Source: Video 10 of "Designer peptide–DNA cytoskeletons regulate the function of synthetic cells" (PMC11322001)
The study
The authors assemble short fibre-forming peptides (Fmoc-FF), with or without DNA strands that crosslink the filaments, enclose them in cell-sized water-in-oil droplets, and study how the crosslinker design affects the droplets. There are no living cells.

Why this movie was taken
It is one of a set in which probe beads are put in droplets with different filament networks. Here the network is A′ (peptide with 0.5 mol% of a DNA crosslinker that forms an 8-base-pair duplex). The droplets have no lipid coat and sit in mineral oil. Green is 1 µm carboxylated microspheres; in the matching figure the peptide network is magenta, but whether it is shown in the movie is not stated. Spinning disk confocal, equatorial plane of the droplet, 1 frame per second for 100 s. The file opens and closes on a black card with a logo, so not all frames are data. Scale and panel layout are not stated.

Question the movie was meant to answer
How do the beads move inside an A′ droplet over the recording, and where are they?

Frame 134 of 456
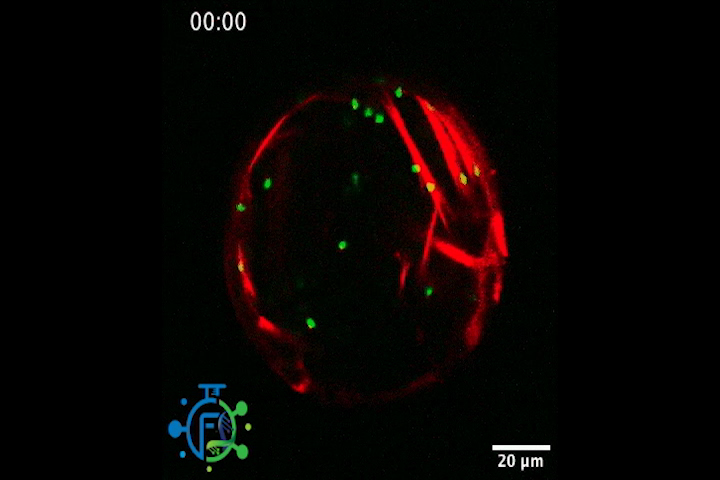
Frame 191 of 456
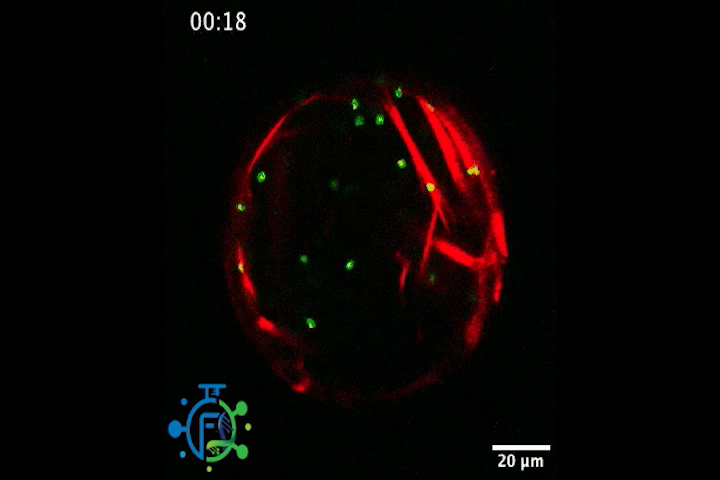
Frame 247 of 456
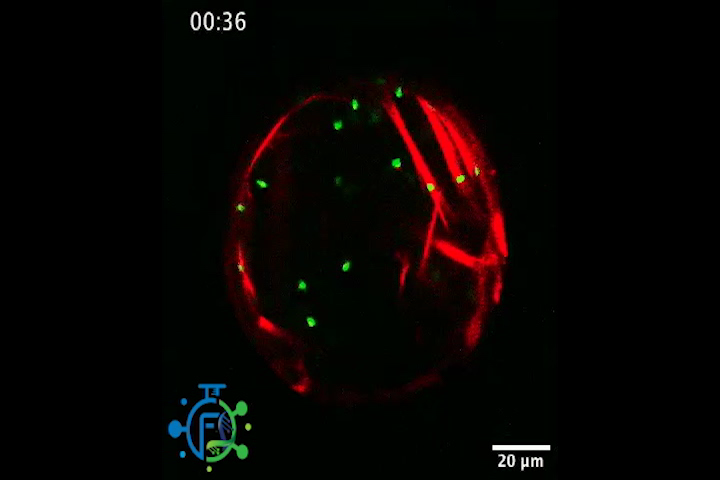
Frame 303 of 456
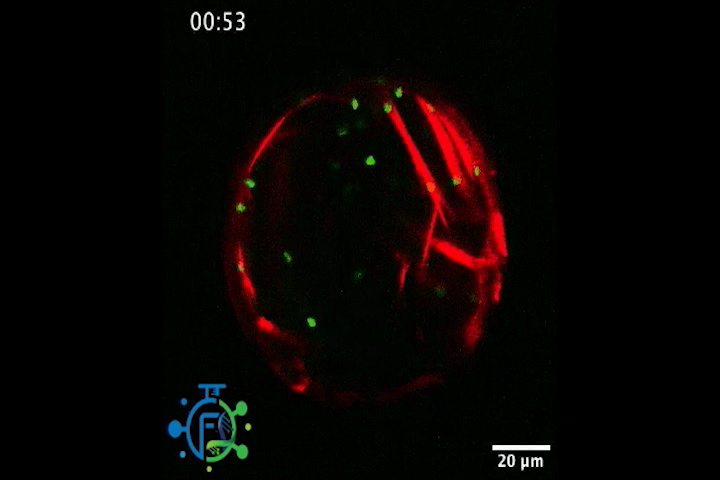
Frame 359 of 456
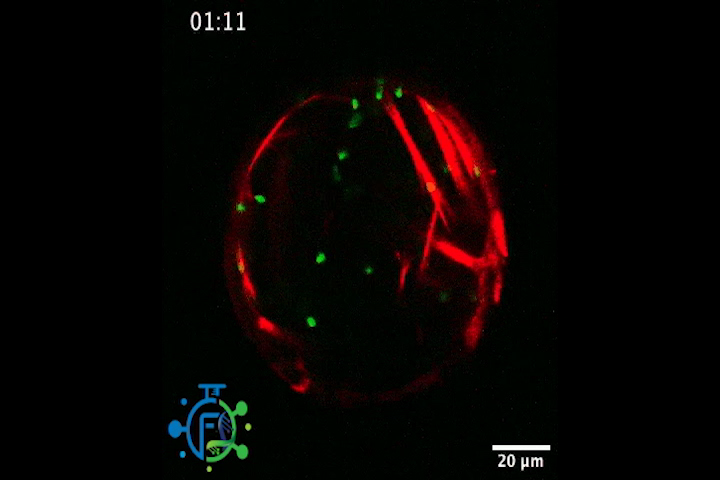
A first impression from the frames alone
One free bead makes a nearly one-way, nearly straight 26 µm trip away from the strut. Seen: this bead leaves the long strut and moves almost steadily away from it (frames 134, 191, 255, 293, 344, 357). It covers about 26 µm by ~70 s, while its sideways excursion, read from the contact sheets, is only roughly 7–8 µm. It stays bright and in focus almost throughout. Established: with D about 0.4 µm²/s, the spread along one axis over 70–80 s is about 8 µm, so 26 µm is roughly a three-sigma excursion, uncommon even among several beads and two axes. Inference: it may be a lucky random walk, a slow local flow, or sliding along an unseen filament that begins at the strut. Two lower interior beads drift the opposite way between about 46 and 86 s (frames 280–407), as weak circulation would produce. Against that, the dim bead near the end of the trip stays within about 9 µm throughout.

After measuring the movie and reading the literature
Long bead trip is probably random wandering
One of nine loose beads in an artificial-cell droplet wanders about a quarter of the droplet's width away from a fibre bundle; this is most likely a rare stretch of ordinary random motion, although a weak local flow cannot be ruled out.

In this synthetic cell, peptide fibres crosslinked by DNA form struts and a patchy cortex. Some probe beads stick to them; others roam the watery interior. One roaming bead began against a strut and ended far across the upper lumen. Was it carried?

What could not be tested comes first: there is no second A' bead movie, and bead height is not recorded. Within this movie the random-walk test is borderline, so the verdict is an inference.

The trip is real, in 1 of 9 free beads. Followed through 92 clean frames without ambiguity, the bead ends 26.6 µm from its start, or about 24 µm by the scale bar of Fig. 5a. Eight stuck beads stay put. But it is not steady: the bead hovers for over 20 s, travels 19 µm between 37 and 68 s, then stops and turns down the image.

Several measurements favour a push. The mean leftward step differs from zero, the displacement is 5.5 times the Brownian expectation while the other eight average 0.56, and the chance of so long a trip among nine beads is 3.7%. Across the nine beads, net motion is larger in x than y (p=0.005; 0.10 without this bead), with leftward drift in 5 of 6 upper beads and rightward in 3 of 3 lower ones, as weak circulation might give. Neither the fibre-only droplet nor bulk fibres show such anisotropy; Am-A'm has no mobile beads.

Other measurements favour chance. One-second steps are equal in both directions and show no lag-1 persistence. A flow fitted to the other eight beads predicts -0.02 +- 0.04 µm/s at this bead against -0.29 seen, and the wrong direction during the run, when its nearest upper neighbour moved 4 µm the other way. Among 63 mobile tracks in three movies, an outlier this large has a 23% chance, though pooling dilutes the test.

A hidden filament looked tempting because averaged red shows a line on the path. That is the bead's own signal in red: it vanishes when pixels near beads are excluded.

The paper draws the first 30 s of this bead in Fig. 5a and treats such beads as freely diffusing. It does not mention the later run.

I judge a rare random walk about 75% likely, flow 18%, a hidden filament 5%. The trip is seen; its cause is not. The drift test would miss a true drift of this size half the time, so more A' droplets tracked in three dimensions are needed.

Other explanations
1. Local flow or circulation: about 18%, raised after a missing shear test. FOR: mean x drift is leftward in 5 of 6 upper free beads and rightward in 3 of 3 lower ones; x shear with height has t=2.40 with this bead, 1.82 without; rotation t=-2.05 with, -1.56 without. In the reader's 46-86 s window, lower lumen beads do drift right (translation t=3.7). AGAINST: linear flow fitted to the other eight predicts -0.02 +- 0.04 µm/s at this bead, not -0.29, and rightward during 37-68 s; the nearest upper bead (4, about 11 µm away) moved 4 µm right during the run; pairwise step correlations average -0.003 (x) and 0.044 (y). A shared linear flow could supply only a minor part; a flow a few µm wide is untested.
2. Sliding along an unseen filament: about 5%. FOR: the raw mean red image has a faint line on the path; 20-s y MSD is low (P=0.125). AGAINST: the line is the bead's own signal in red (68 grey levels at its centre; other beads 26-76); with pixels near beads masked the path profile is flat (about 3.5-4.2 grey levels) before and after, while other dim structures remain. One-step motion across the path equals that along it (0.80 vs 0.83 µm). Sub-detection filaments remain possible.
3. Weak binding to the strut then release: compatible for the first 14 s (x step SD 0.45 against 0.7-1.0 later); cannot drive the later run.
4. Identity swap under 1%; stage drift, frame duplication and stretched pixels excluded as cause.

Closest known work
PMC11322001 (opened), nearest: same droplet and bead, first 30 s traced, beads treated as free diffusers near D of water. Left as new: only the later 37-68 s run of 1 of 9 beads and a weak x/y anisotropy in one movie. PMC13056362 (opened, passages): aTrack, likelihood-ratio test of directed against Brownian single tracks; same question, other systems, code not run. PMC12934255 (opened, term search): peptide cytoskeleton in water-in-oil droplets, no bead or Brownian passages. PMC2737638 (abstract opening only): thermal forces drive submicron particles in living cytoskeleton; similar conclusion, in cells.

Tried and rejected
Red line on the path as a filament: rejected by masking beads. Shared rotation or shear: not significant without this bead over the whole movie (t=-1.56, 1.82) and too small at it; not excluded. Unusual straightness: ordinary for its length. My first draft's argument that nine beads average 1.10 is weakened, since eight average 0.56. The joint 70-s test is post hoc in end time. Control frame selection was redone in a check with a uniform method and agreed; rerun on the main movie it gave maximum q 5.8 and anisotropy p=0.004. The Am-A'm scale is approximate, which does not affect its finding of no mobile tracks. A check ran out of memory.

